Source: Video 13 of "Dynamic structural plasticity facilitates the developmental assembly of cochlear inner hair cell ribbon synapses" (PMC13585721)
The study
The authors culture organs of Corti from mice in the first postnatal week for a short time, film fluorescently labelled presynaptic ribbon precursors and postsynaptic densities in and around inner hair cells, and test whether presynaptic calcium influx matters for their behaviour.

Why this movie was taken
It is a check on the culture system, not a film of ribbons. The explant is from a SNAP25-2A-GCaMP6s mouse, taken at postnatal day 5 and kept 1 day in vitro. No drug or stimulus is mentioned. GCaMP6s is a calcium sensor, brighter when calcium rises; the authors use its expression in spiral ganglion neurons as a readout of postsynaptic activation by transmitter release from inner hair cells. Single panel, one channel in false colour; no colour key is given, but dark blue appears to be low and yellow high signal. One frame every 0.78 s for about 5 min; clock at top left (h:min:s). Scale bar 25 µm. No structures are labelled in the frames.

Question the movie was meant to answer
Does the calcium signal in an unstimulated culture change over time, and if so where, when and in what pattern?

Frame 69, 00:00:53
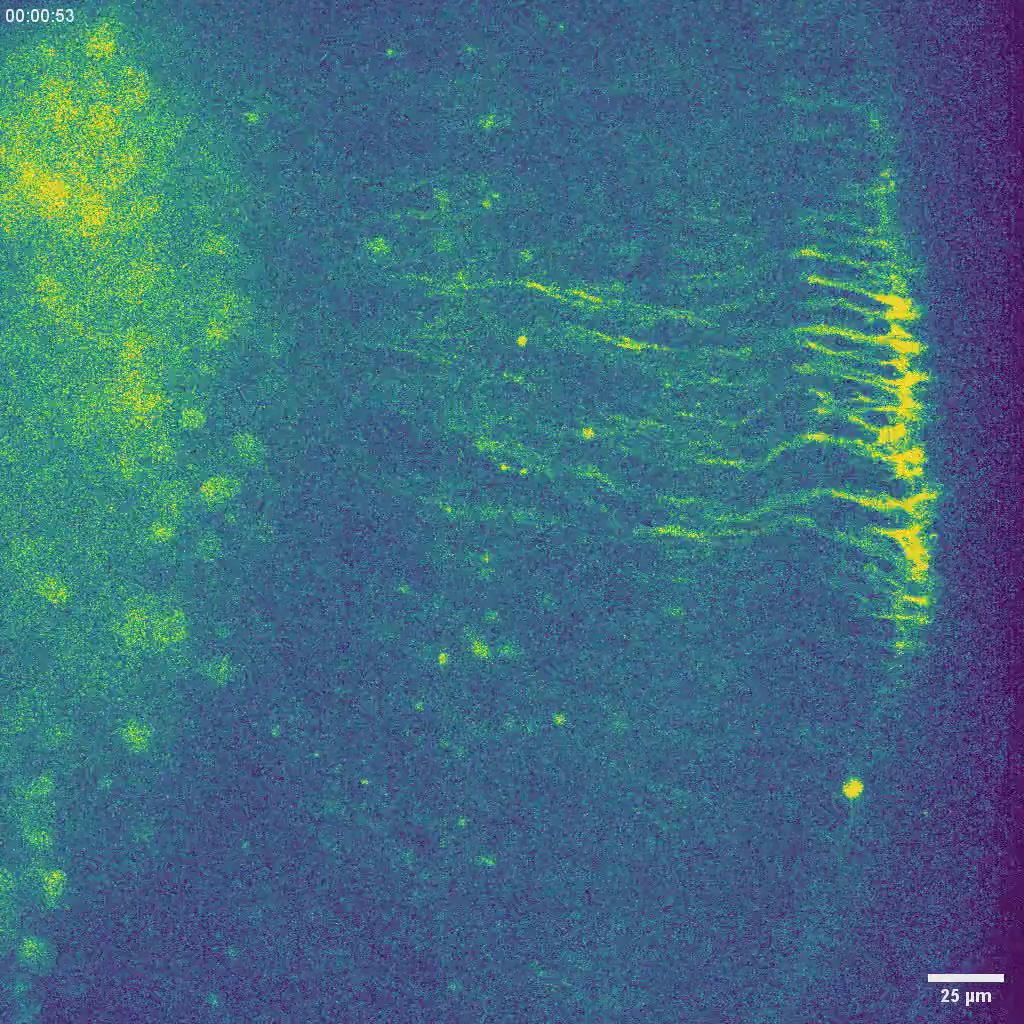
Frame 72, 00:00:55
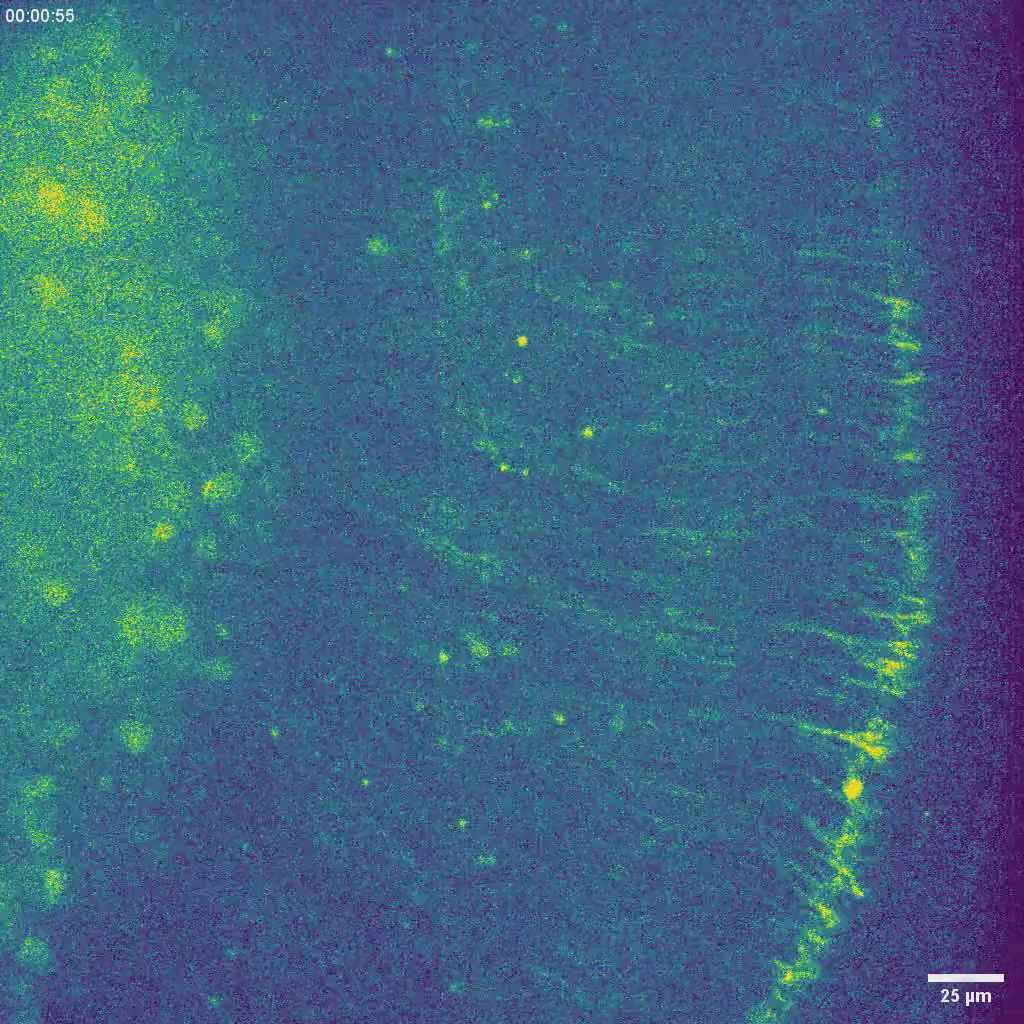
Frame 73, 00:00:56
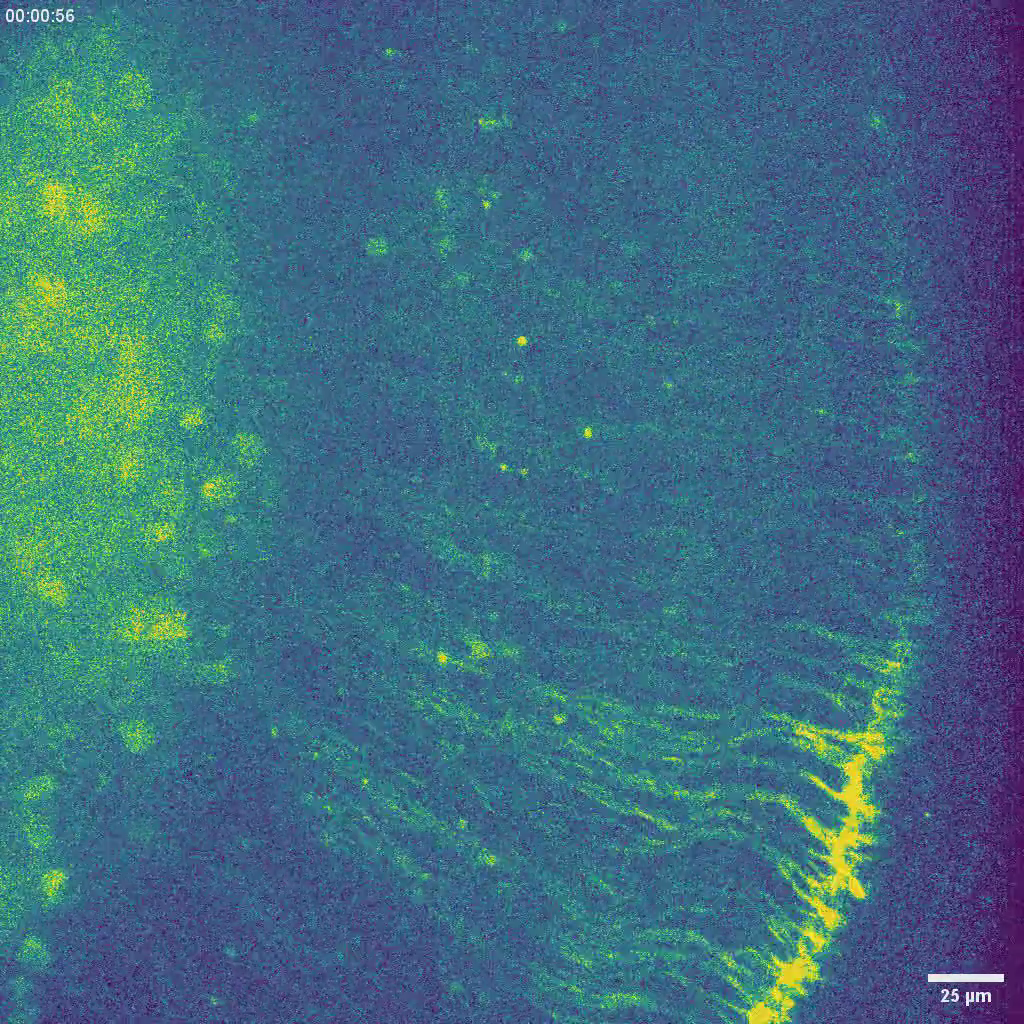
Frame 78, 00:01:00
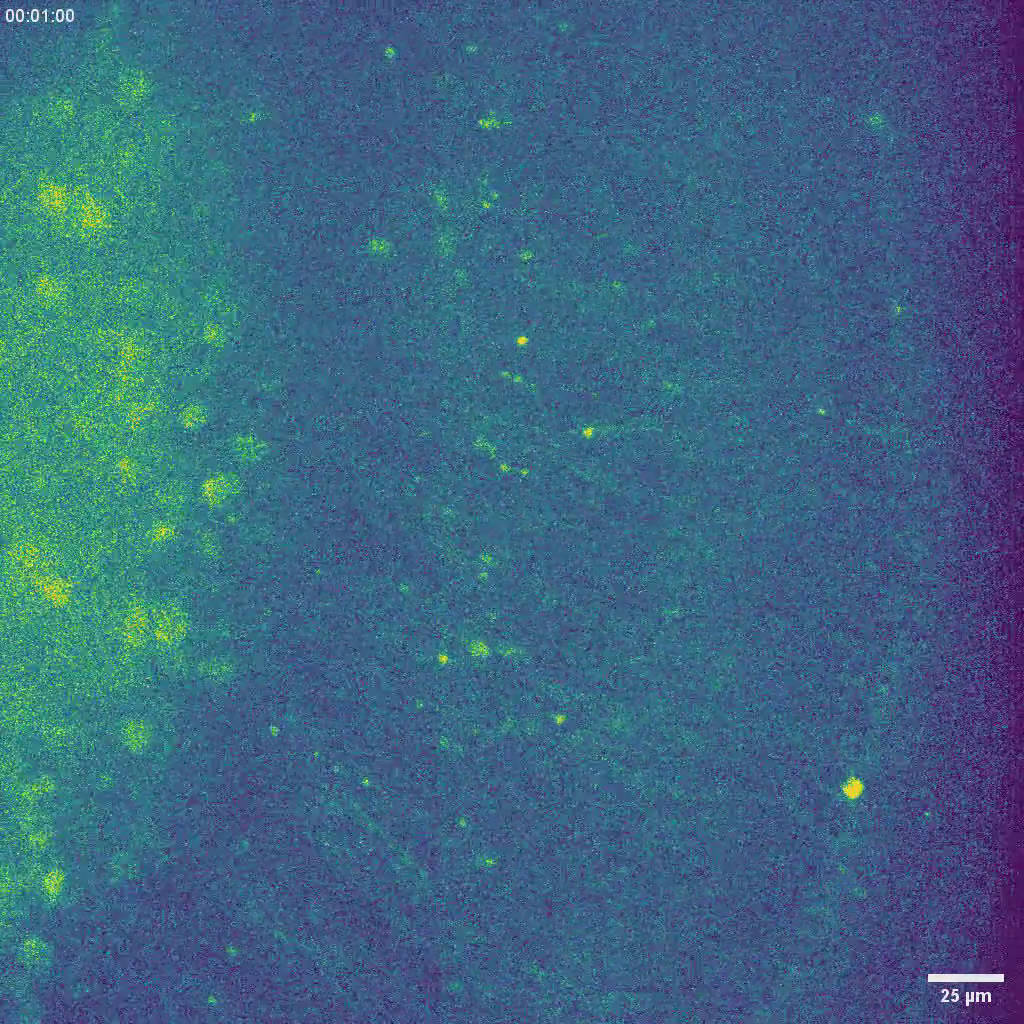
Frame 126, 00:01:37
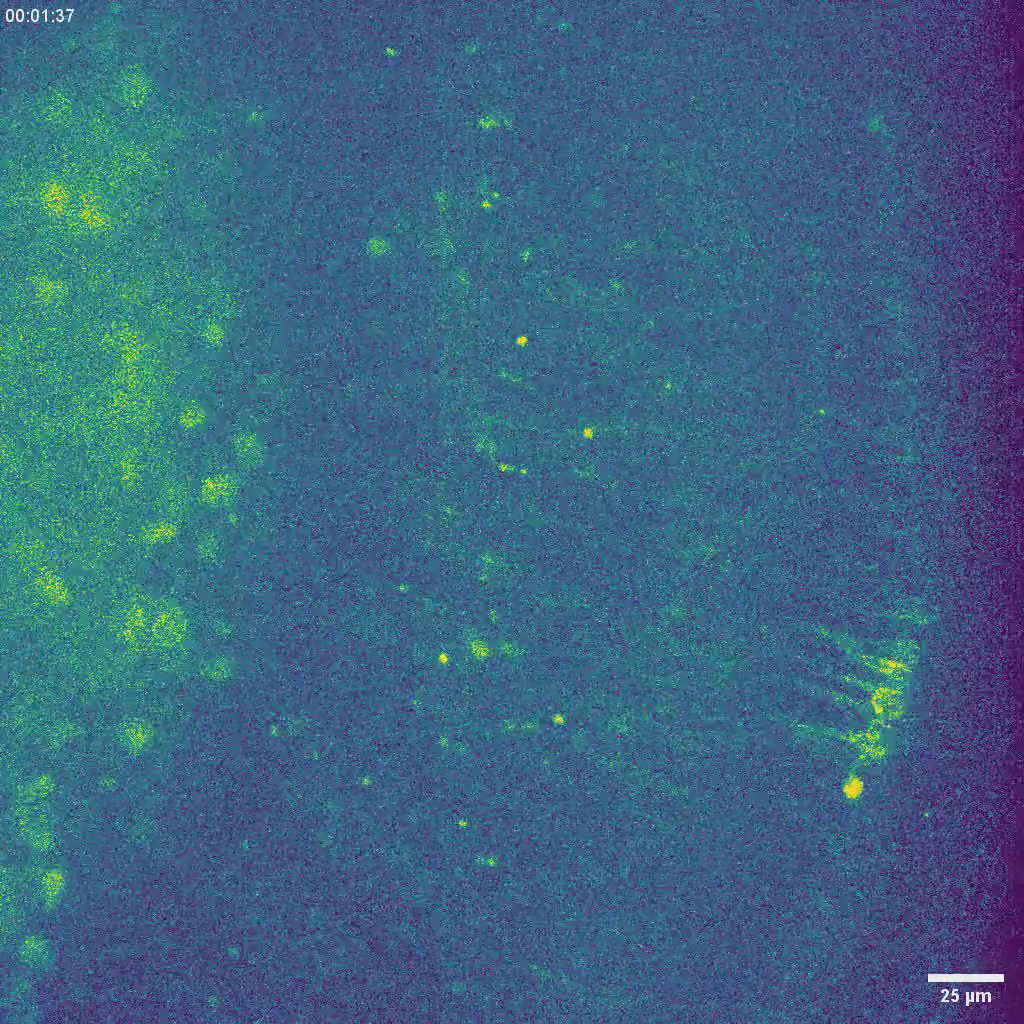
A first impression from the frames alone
Three separate bursts fire in row order a few seconds apart, as if a slow hidden wave were triggering fast local bursts. Between about 1:19 and 1:29 three disjoint stretches fired one after another in positional order, with quiet terminals between them and each stretch active only 2-3 s. The sampled frame at 1:24 falls in a quiet moment between them. My notes called these independent triggers. If the centres are roughly 100 µm apart and the onsets 3-4 s apart, the implied drift is about 25-35 µm/s. That is slower than the 50-60 µm/s of the continuous waves here and near the supporting-cell wave speed cited in the notes (22 ± 8 µm/s). Inference: a slow wave in supporting cells could pass unseen and ignite only some hair cell groups, so separate bursts would belong to one event. Chance order among three events is a serious alternative.

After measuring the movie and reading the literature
Three ordered bursts, but uneven timing between them
Three separate stretches of nerve endings in a young mouse cochlea did light up in order along the row within about 8 seconds, but the two jumps imply very different speeds (about 77 and 23 µm/s), so one steady slow hidden wave does not fit, and whether anything links the bursts cannot be tested in this movie.

Before hearing starts, inner hair cells fire spontaneously and excite auditory nerve endings. Here the endings carry the calcium sensor, so a burst marks hair cells that presumably just released transmitter. The question was whether three bursts between 1:18 and 1:29 belonged to one slow, unseen supporting-cell wave.

What cannot be tested comes first. Supporting cells are not labelled, and no other movie of the paper carries a calcium sensor by its caption (one opened). The movie holds 22 events. It contains one ordered triplet, against 0.3-0.4 expected by shuffling, p about 0.3. But when I planted true slow triplets, the test found them in only 10% of runs with one and 50% with four. It neither supports nor excludes a link.

The bursts are real: 3 of 3 are disjoint and in order, at 0-54, 165-220 and 238-340 µm, starting at 78.8, 81.1 and 85.8 s. Onset frames are the same at five thresholds, and the row between stays near baseline. Duplicated frames and drift are excluded.

The estimated drift of 25-35 µm/s does not survive. The first jump is 181 µm in 2.3 s and the second 110 µm in 4.7 s. With a frame of timing error these are 58-116 and 20-28 µm/s, so no steady speed fits both. One straight front misses by up to 3.1 s. The first burst's own front, about 32 µm/s, was too slow to reach the second starting point in time. If the first burst began unseen above the field, the first leg could be slower, about 41-49 µm/s for a start 200 µm away, but still faster than the second.

Of 16 events at least 30 µm long, 13 began inside their visible ends. Separate starting points are therefore the rule in this explant. A hidden trigger would also give them, so this does not decide the cause. Against my reading, one of nine lag tests gave 5 of 9 top events followed by a distant one, p = 0.029 uncorrected.

The paper uses S13 only to show that cultures keep spontaneous activity; the passages and Figures S5 and S7 examined do not analyse its pattern. The nearest paper describes local supporting-cell waves starting hair cell activity that then spreads faster along the row. Another describes a fast supporting-cell flash followed by a series of waves.

I conclude that separate local ignitions in coincidental order are likeliest (about 65%). A steady slow wave is about 5%; faster, oblique or changing triggers remain open.

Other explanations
1. One steady slow supporting-cell wave (about 22 µm/s) along the row: about 5%. For: second leg 23 µm/s. Against: first leg 58-116 µm/s; burst 2 too early for it; supporting-cell waves average 34 µm long in vivo, far short of roughly 290 µm, although explants may differ. Shuffle tests are too weak to count for or against.

2. A fast supporting-cell flash ('calcium lightning', 70.6 µm/s, followed by a series of waves) seeding several groups with different delays: about 12%. For: P4-P7 rats and mice; uneven delays allowed; weak top-first hint. Against: close pairs not in excess (9 against 8.0); nothing here labels it.

3. A wave oblique to the row, or one with changing speed: about 10%. Uneven apparent speeds are allowed. Not testable in one neuronal channel. No glow moved through the silent gaps, and puncta moved at most about 0.2 µm SD apart from one low-contrast punctum at 0.44 µm, but there was no positive control for supporting-cell shrinkage.

4. Imaging artefact: under 2%. The remainder, about 6%, is unassigned.

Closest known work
PMC11695946 (opened), nearest: in live mice supporting-cell waves (22 ± 8 µm/s, mean length 34 µm) start hair cell activity that then spreads along the row faster (61 ± 38 µm/s); Snap25-GCaMP6s terminals imaged too. Same: local start, then spread along the row. Differs: no ordered series of disjoint bursts in the passages read. Probable source of the 22 ± 8 figure.

PMC6077211 (opened): explants; synchronized bursts mostly triggered by supporting-cell waves, some without. Field of about 8 hair cells.

PMC13402436 (opened): fast 70.6 µm/s supporting-cell flash, then a series of waves; closest to a common trigger, but fast, and recorded in supporting cells.

PMC6262317 (opened): synchrony falls with distance by P6-P7.

PMC7015667 (opened): coordinated activity in P5+1DIV explants needs P2RY1.

PMC13237392 (opened): review; long-range spread mechanism unknown.

Left as new: only one ordered triplet in one movie, with no shown link.

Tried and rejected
One constant-speed front through the three bursts. Excess ordered triplets over 24 detection settings, 32 printed combinations: smallest p 0.06, but power only 10-50%, so uninformative rather than negative. Slow pairs 3 against 3.1 and close pairs 9 against 8.0. Moving sub-threshold glow in the silent gaps: none. Tissue motion and background change: none clear, no positive control. Top-first lead: 1 of 9 tests at p = 0.029. My earlier use of two-way spread as evidence against a hidden trigger is withdrawn: such a trigger predicts it too.

